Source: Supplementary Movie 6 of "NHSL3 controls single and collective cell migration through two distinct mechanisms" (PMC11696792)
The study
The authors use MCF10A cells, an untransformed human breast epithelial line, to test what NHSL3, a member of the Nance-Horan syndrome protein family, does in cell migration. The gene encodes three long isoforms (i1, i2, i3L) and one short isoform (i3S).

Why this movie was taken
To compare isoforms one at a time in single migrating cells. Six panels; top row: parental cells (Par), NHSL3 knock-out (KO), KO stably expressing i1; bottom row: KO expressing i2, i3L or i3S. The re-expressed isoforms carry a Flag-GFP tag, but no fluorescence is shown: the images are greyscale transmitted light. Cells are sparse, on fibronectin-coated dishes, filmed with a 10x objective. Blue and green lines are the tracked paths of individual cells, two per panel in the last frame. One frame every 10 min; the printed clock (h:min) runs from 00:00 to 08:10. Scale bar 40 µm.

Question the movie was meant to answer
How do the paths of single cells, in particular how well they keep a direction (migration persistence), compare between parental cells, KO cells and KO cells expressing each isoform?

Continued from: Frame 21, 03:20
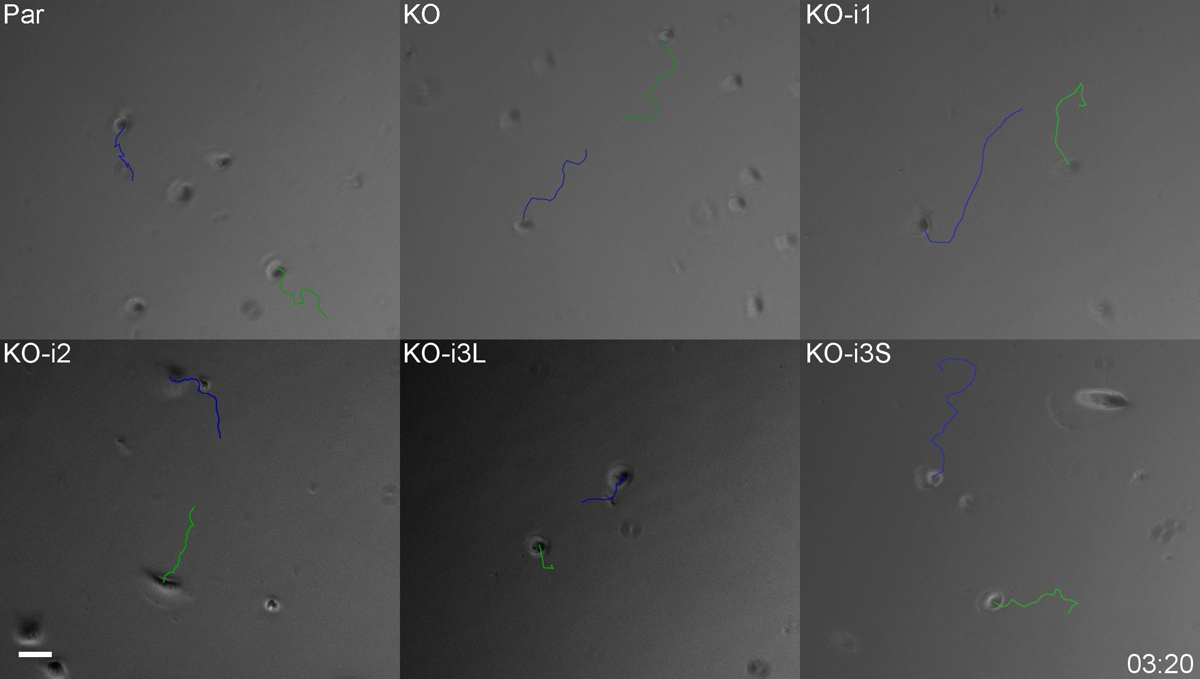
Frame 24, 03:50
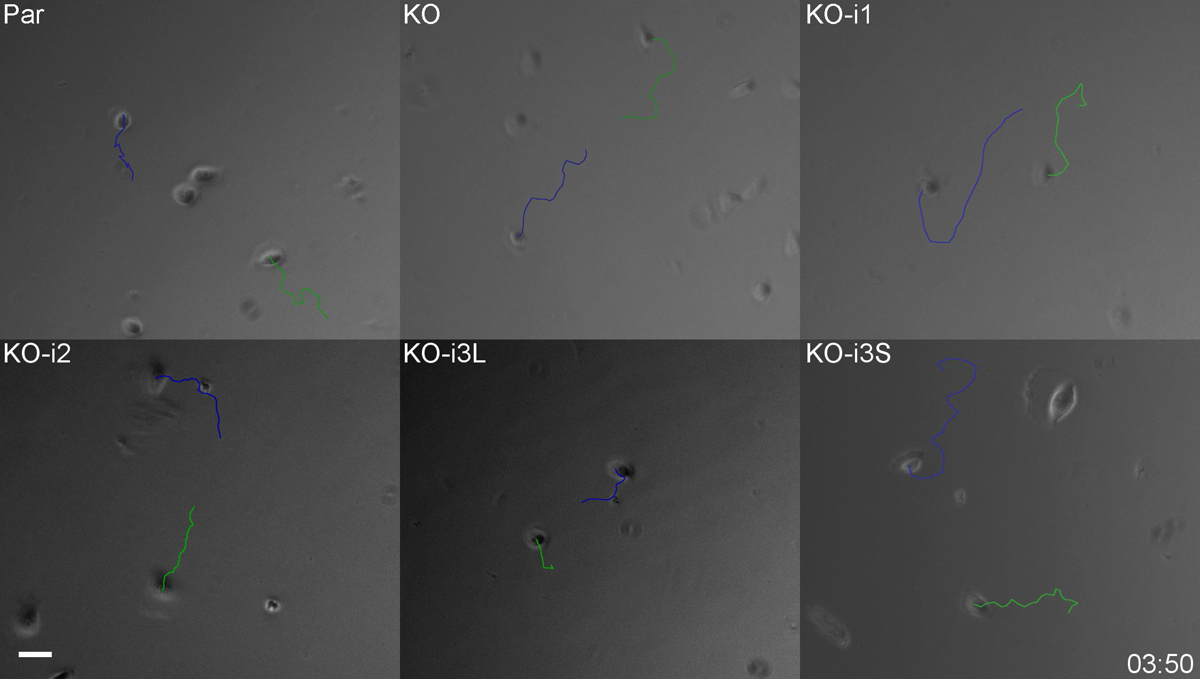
The large untracked i3S cell now brings its body into line with its front. Its fan advances left with an irregular rim while the body follows; the pointed rear left after the long taper snapped is still present at 03:30, the body shortens from about 70 to 40 µm by 03:40, and by 03:50 it lies broadside behind the sheet. Probably branched actin kept pushing the front while adhesion loss and contraction freed the back.

The upper tracked i3S cell had its skirt on the left at 03:20; it then turns left and curves upward as the skirt shifts to its upper-left flank. Its partner keeps a leftward heading.

The once-straight i1 cell continues back upward, then hooks right, and its partner also turns. The lower i2 cell stalls, while the upper one advances left. Two untracked parental cells touch again, and the KO cell that had met one edge daughter now abuts the other, so contact recurs. Both i3L cells barely advance, and genotypes still overlap.

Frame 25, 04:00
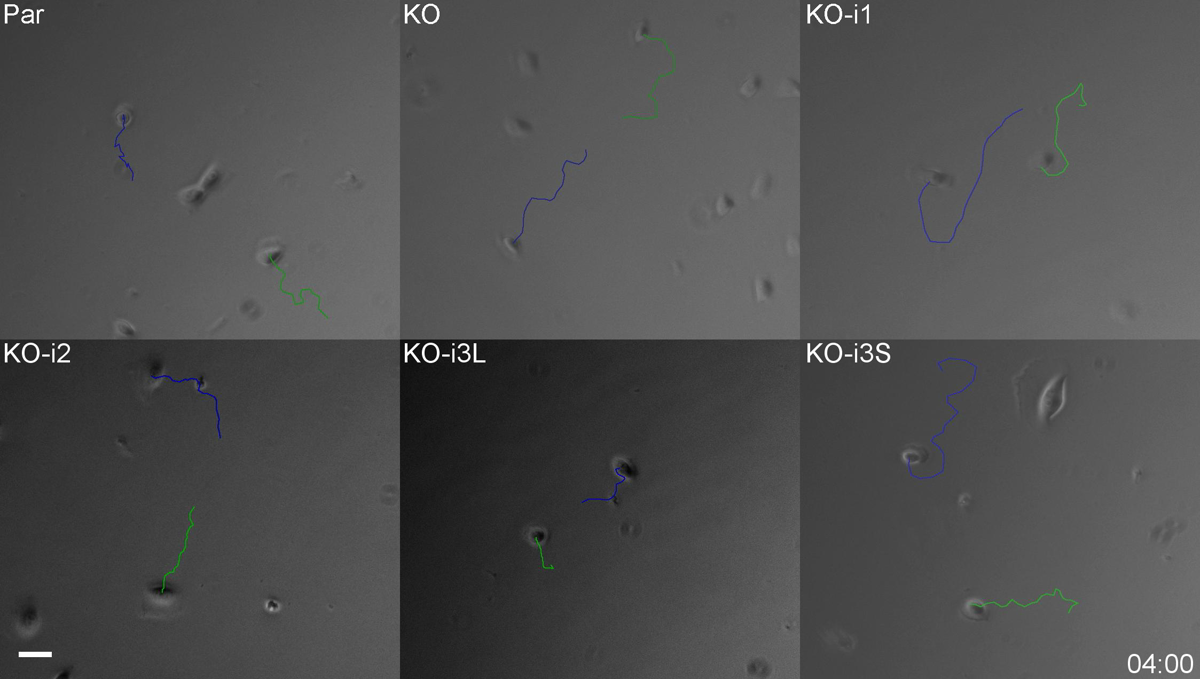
The upper tracked i3S cell keeps turning because its front keeps rotating. Its skirt, on the upper-left flank at 03:50, now lies mainly on the upper-right side, while the body has stepped upward. This continues the same clockwise turn, and the skirt now points back into the loop. Branched actin probably fades at one end of the lamellipodium as it builds at the other, so the axis rotates rather than collapsing. If so, the next steps should bend right.

The large untracked i3S cell shows the stable alternative: its rim and broadside body both move left by similar amounts, suggesting that protrusion and retraction are matched.

The lower i2 cell widens behind a restored broad sheet but barely advances, again separating having a front from moving. Both i1 cells continue curving, one upward and the other rightward. The touching parental pair lengthens into a dumbbell. Persistence still cannot be ranked.

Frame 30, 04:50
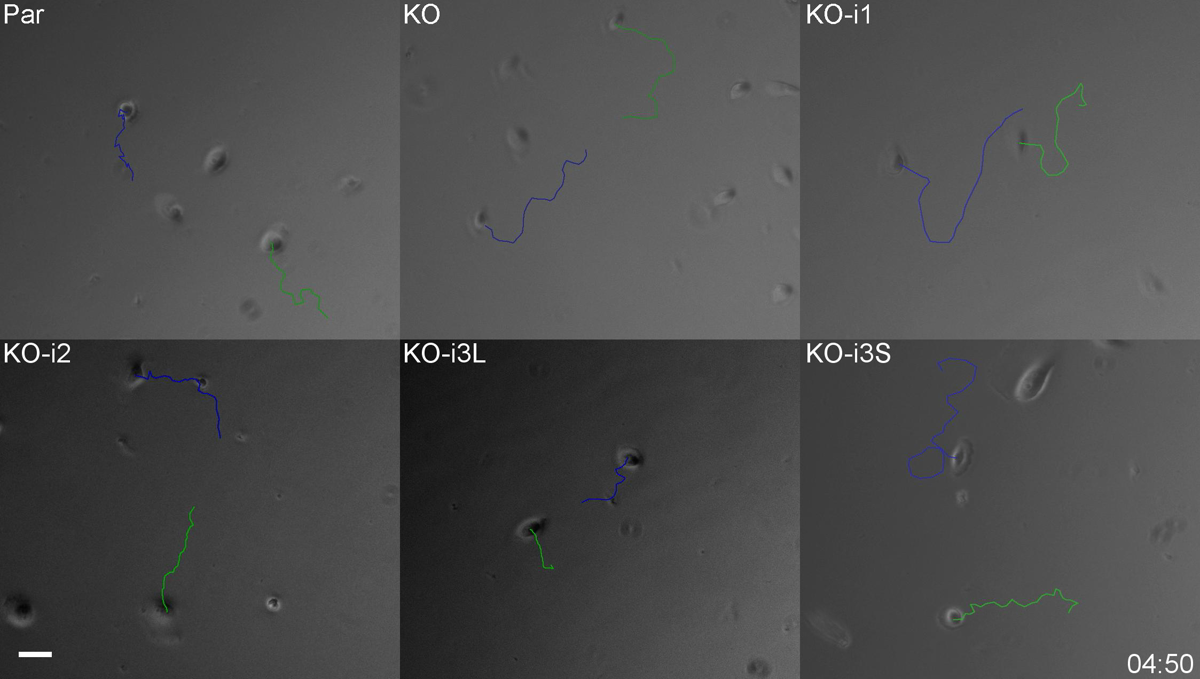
The upper tracked i3S cell completes its loop, supporting the 04:00 idea of a rotating front. It turns up and right, recrosses its own track and by 04:50 moves away to the right, its body stretched across the path behind a right-side skirt. Sustained protrusion can therefore produce a circle rather than a straight course.

The large untracked i3S cell weakens my stable-front reading: its body stretches into a crescent by 04:20–04:40 while the fan fades, then its lower end withdraws and the cell becomes a tilted oval with a smaller sheet. Adhesion loss and contraction probably drove that withdrawal.

One i1 cell stretches into a faint spindle and stays put until 04:40, then gathers at its left end, a step of roughly 40 µm. The long stall followed by a jump suggests release of the opposite adhesions. Its partner turns up, then left.

The parental dumbbell separates by 04:20 and its cells move apart, so contact was transient. One KO cell makes a broad U-turn while the other arcs smoothly. Persistence remains unranked.

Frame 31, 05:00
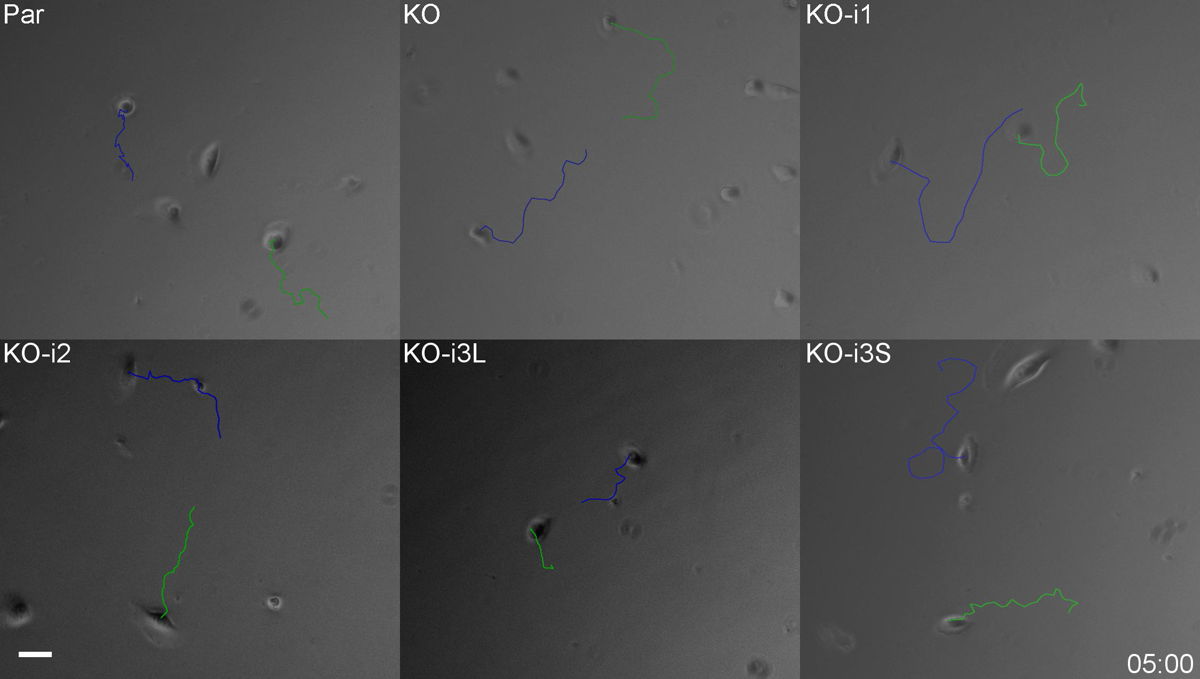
The lower i2 cell now reorganises its front. At 04:50 its body sat behind a broad, diffuse sheet; ten minutes later the cell is stretched obliquely with tapered ends, the sheet has shrunk to a folded band along its lower side, and the path kinks toward the lower left. The lamellipodium probably withdrew over most of its width while the two ends stayed adherent. Earlier sheets on this cell re-formed without loss of heading, so this may be only a sidestep.

Elongation is not isoform-specific: the large untracked i3S cell, an untracked parental cell and the i1 cell that had just gathered itself all lengthen. The lower i3S cell stretches along its course but barely advances, whereas the upper one stretches across its rightward course.

One tracked KO cell swings its body and hooks back downward, while the second i1 cell rounds up and turns upward. One step does not rank persistence.

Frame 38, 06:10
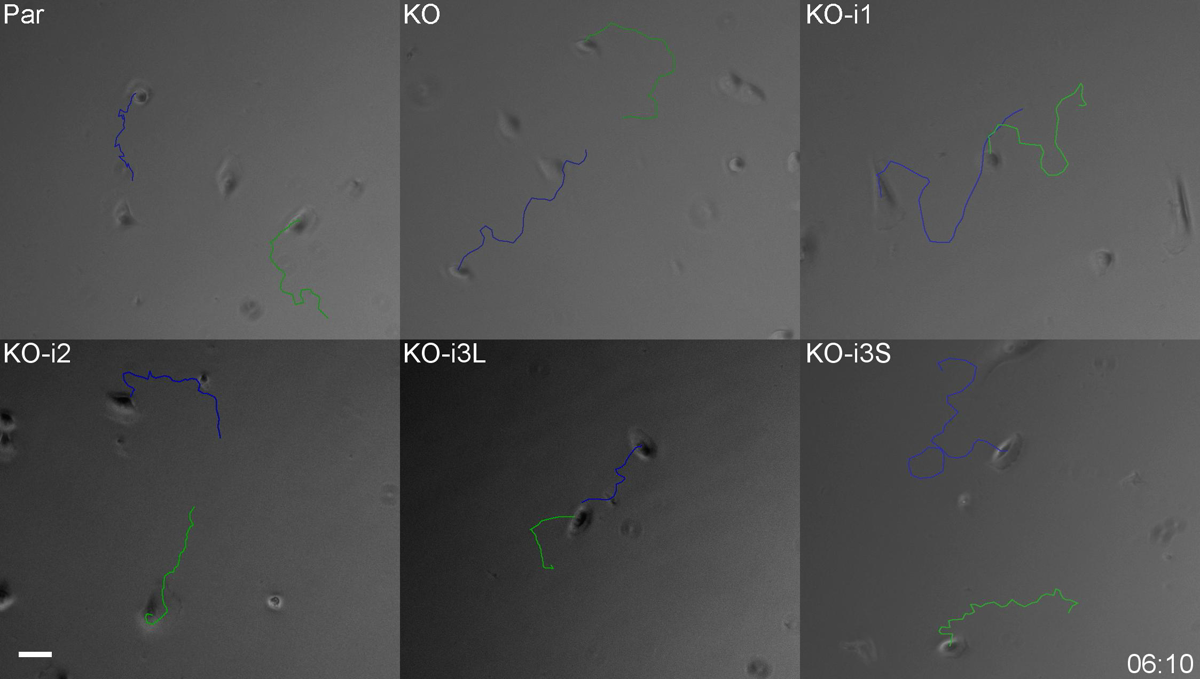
The upper i2 cell now replaces its front and reverses. Its leftward advance stops by 05:20 while a sheet spreads on its lower-left flank; by 05:40 the sheet lies broadly below the body, which edges slightly back, and only by 06:10 has the body dropped toward it. Branched actin was probably rebuilt on the flank well before traction and rear release moved the body.

The lower i2 cell makes a tight hook and ends elongated upward, so its front collapse was a lasting loss of heading, not the sidestep I suggested at 05:00. Two untracked i2 cells enter at the field edge, already joined by a narrow waist at 05:50-06:00.

One i3L cell, which had crept only about 55 µm in five hours, turns and travels as far again to the right within 70 minutes, about four times faster, so slow movement was not a fixed state. The lower i3S cell rounds by 05:20 and by 06:00 has hooked downward, ending its long leftward run.

One KO cell makes a small kink but resumes its lower-left course, and the other extends its smooth arc. Without NHSL3, cells can evidently still regain or hold a heading, but two tracks cannot rank persistence.

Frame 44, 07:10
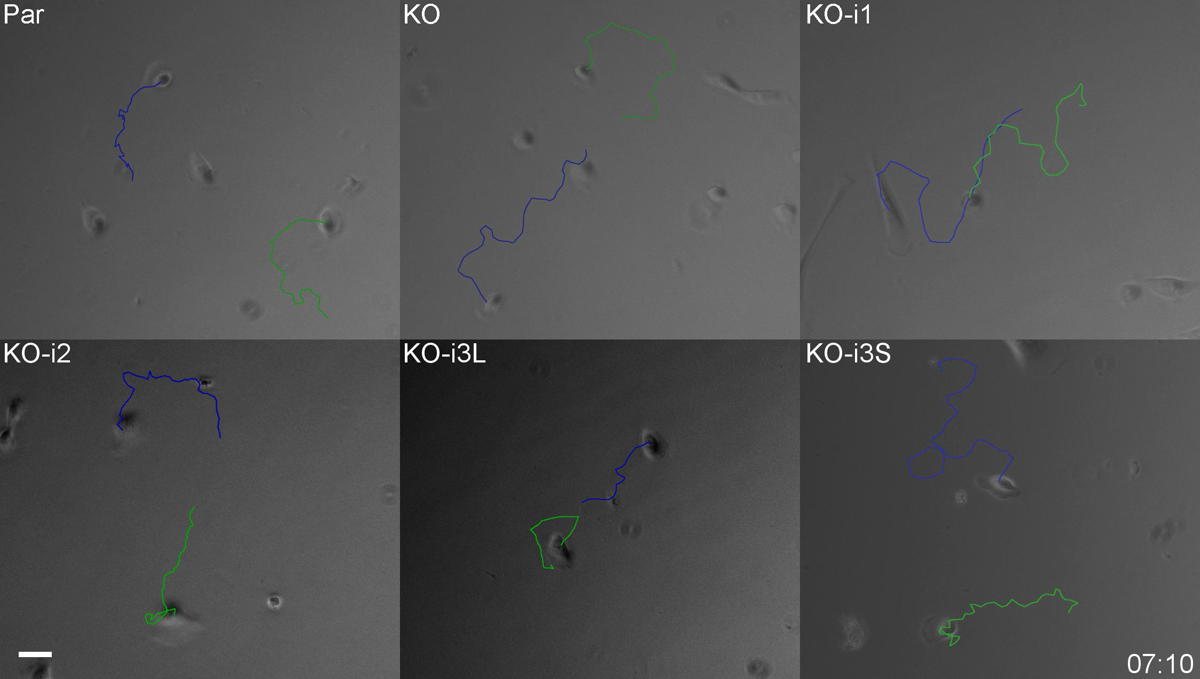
The upper i3S cell again replaces its front before changing course, this time rounding up in between. It stays almost in place through 06:40, tilted and narrow, while the skirt on its lower-right flank gives way to one at its lower-left end. It is compact at 06:50, then lengthens across its new downward course with a skirt ahead. Old adhesions were probably released before branched actin could build a broad new front.

The lower i2 cell changes front twice. After its hook it spreads a sheet on its right flank and follows it for roughly 30 µm; by 07:00 it lies broadside above a new lower sheet, which is wide by 07:10 but which the body has not yet followed. If that front lasts, the cell should move down.

The i3L cell that had travelled right turns back toward its starting area, so gaining speed did not bring persistence. One KO cell turns sharply to the lower right, while the upper-left parental cell curves smoothly up and right. One i1 cell zigzags down its partner's old track, perhaps by coincidence; the partner, a long spindle, creeps only about 15 µm in the hour. Persistence remains unranked.

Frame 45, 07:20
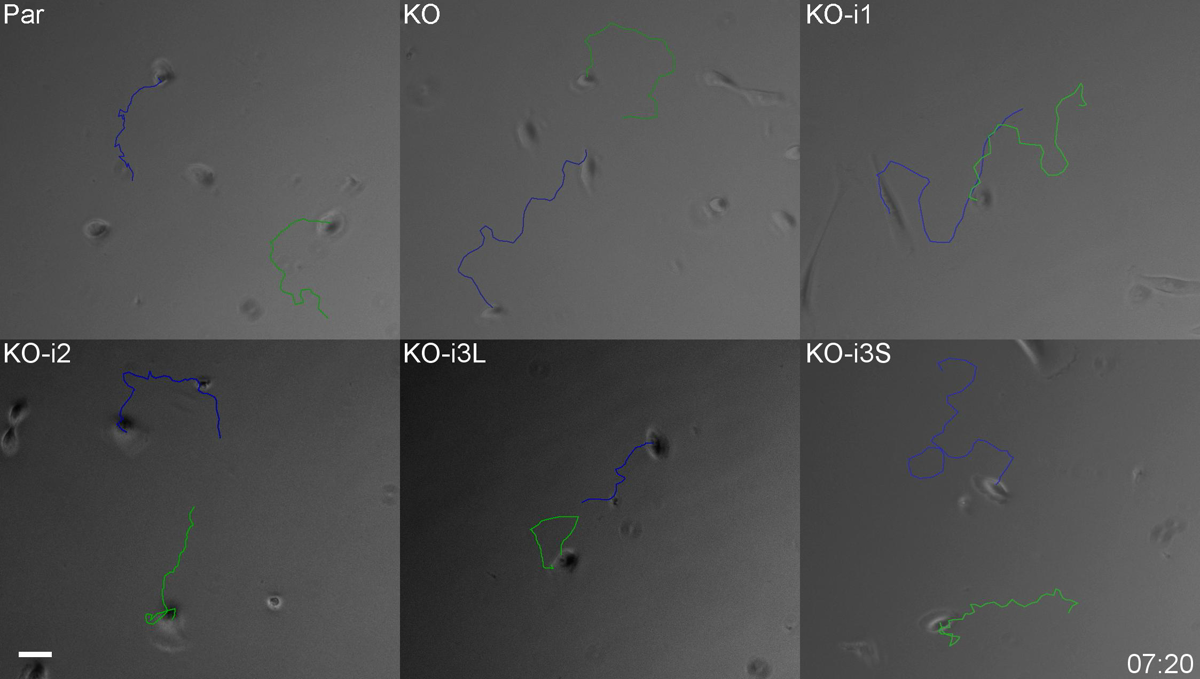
The tracked i3L cell that had turned back now closes its loop: it becomes more compact and its path ends almost where it began. It has crawled well over 100 µm for nearly no net displacement, so its motility is intact but its direction was not kept. Its protrusive front was probably replaced at each corner.

The upper i3S cell continues down-left behind the skirt it rebuilt, its body tilting further as the right end draws in, so this front is now steering it. Its partner, rounder at 07:10, elongates obliquely with a clear skirt on its upper-left flank. It may be re-establishing a front after its downward hook, although its body has hardly moved.

The lower i2 cell's sheet reaches downward but narrows and the body barely follows, so the downward move I expected is unconfirmed. The lower-left KO cell advances to the lower right, broadening across its new course. Two tracks per genotype still cannot rank persistence.

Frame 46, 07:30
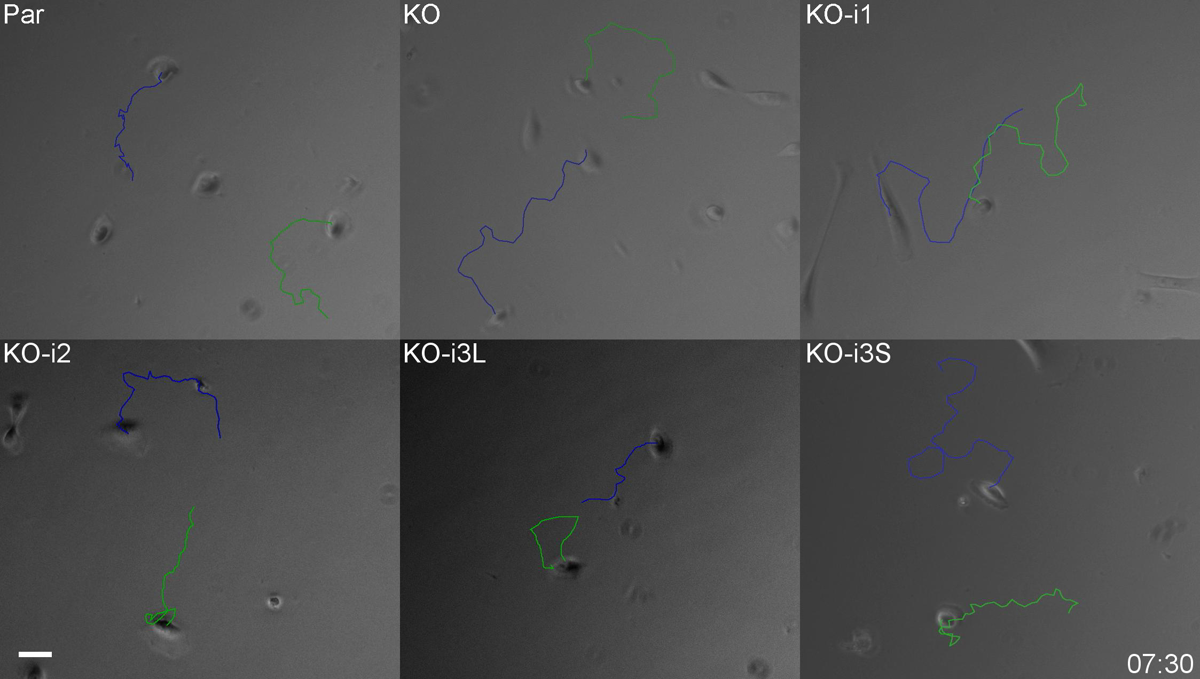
The lower i2 cell now follows the front it rebuilt, confirming the downward move that was still unproven at 07:20. Its body has dropped toward the sheet and stretched broadside behind it, so traction and rear release are probably only now catching up with branched-actin protrusion. The upper i2 cell shows the earlier phase: its body widens and its sheet reaches toward the lower right, but the body scarcely advances.

The lower i3S cell rounds up without losing its front. It was elongated behind an upper-left skirt and is now compact, but a clear skirt still caps it, shifted to the top and upper right. Its protrusive edge is probably rotating while the body lets go of its long axis, so a turn toward the upper right may follow. The i3L cell that looped flattens across the end of its path, perhaps starting a new front.

Two untracked i2 cells at the field edge go from abutting ovals to an hourglass with a narrow waist. They already had such a waist at 05:50-06:00 and no rounding was seen, so if they are sisters their division was well before this; they may also be neighbours that adhere. The lower-left KO cell keeps its lower-right course.

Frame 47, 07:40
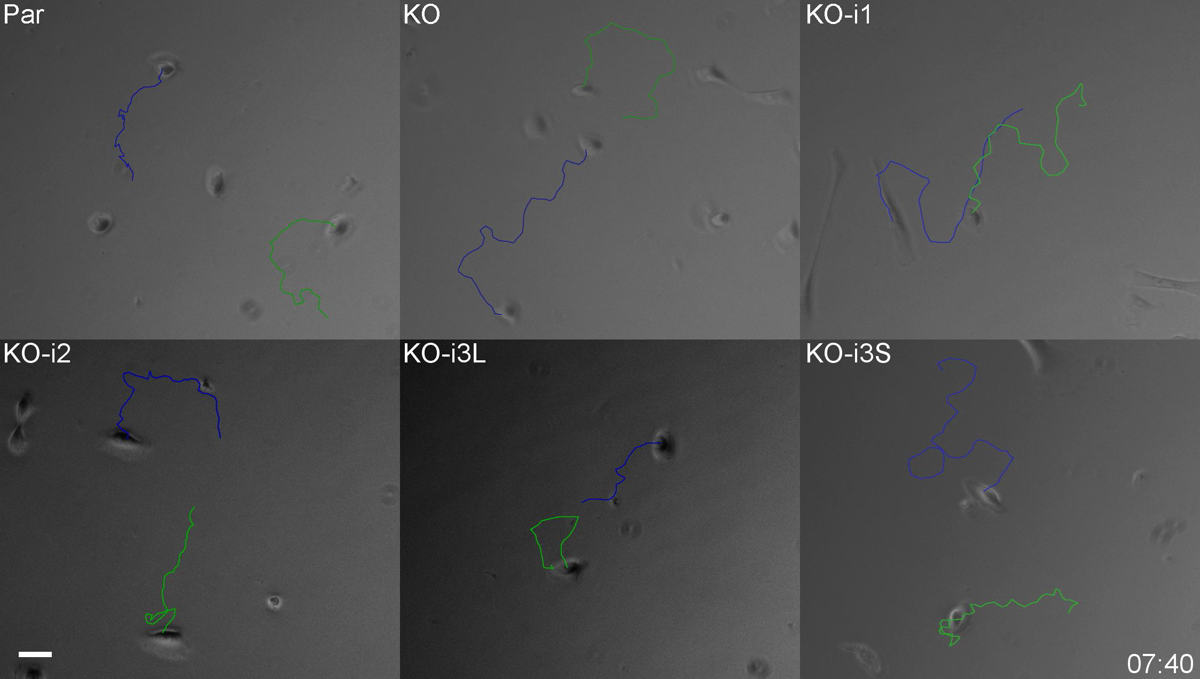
Both tracked i2 cells now share the same polarised layout: a narrow body broadside behind one wide lower sheet. The lower cell takes another short downward step, so its rebuilt front is steering for at least a second interval. In the upper cell, the sheet that reached toward the lower right now spreads more evenly below the body, which flattens behind it but edges down only slightly. Lateral spreading of the lamellipodium probably aligned the body before traction produced much displacement.

The lower i3S cell elongates obliquely and steps up and to the right, back toward its old track, with its skirt along the right side. The front that had rotated to the upper right by 07:30 is thus now leading the body. Its partner tilts and stretches, with little net progress. The zigzagging i1 cell narrows as it continues downward.

The i2 edge pair keeps its narrow waist, which still does not distinguish siblings from neighbours. An untracked KO spindle becomes compact, while the looped i3L cell stays flattened without a clear new heading.

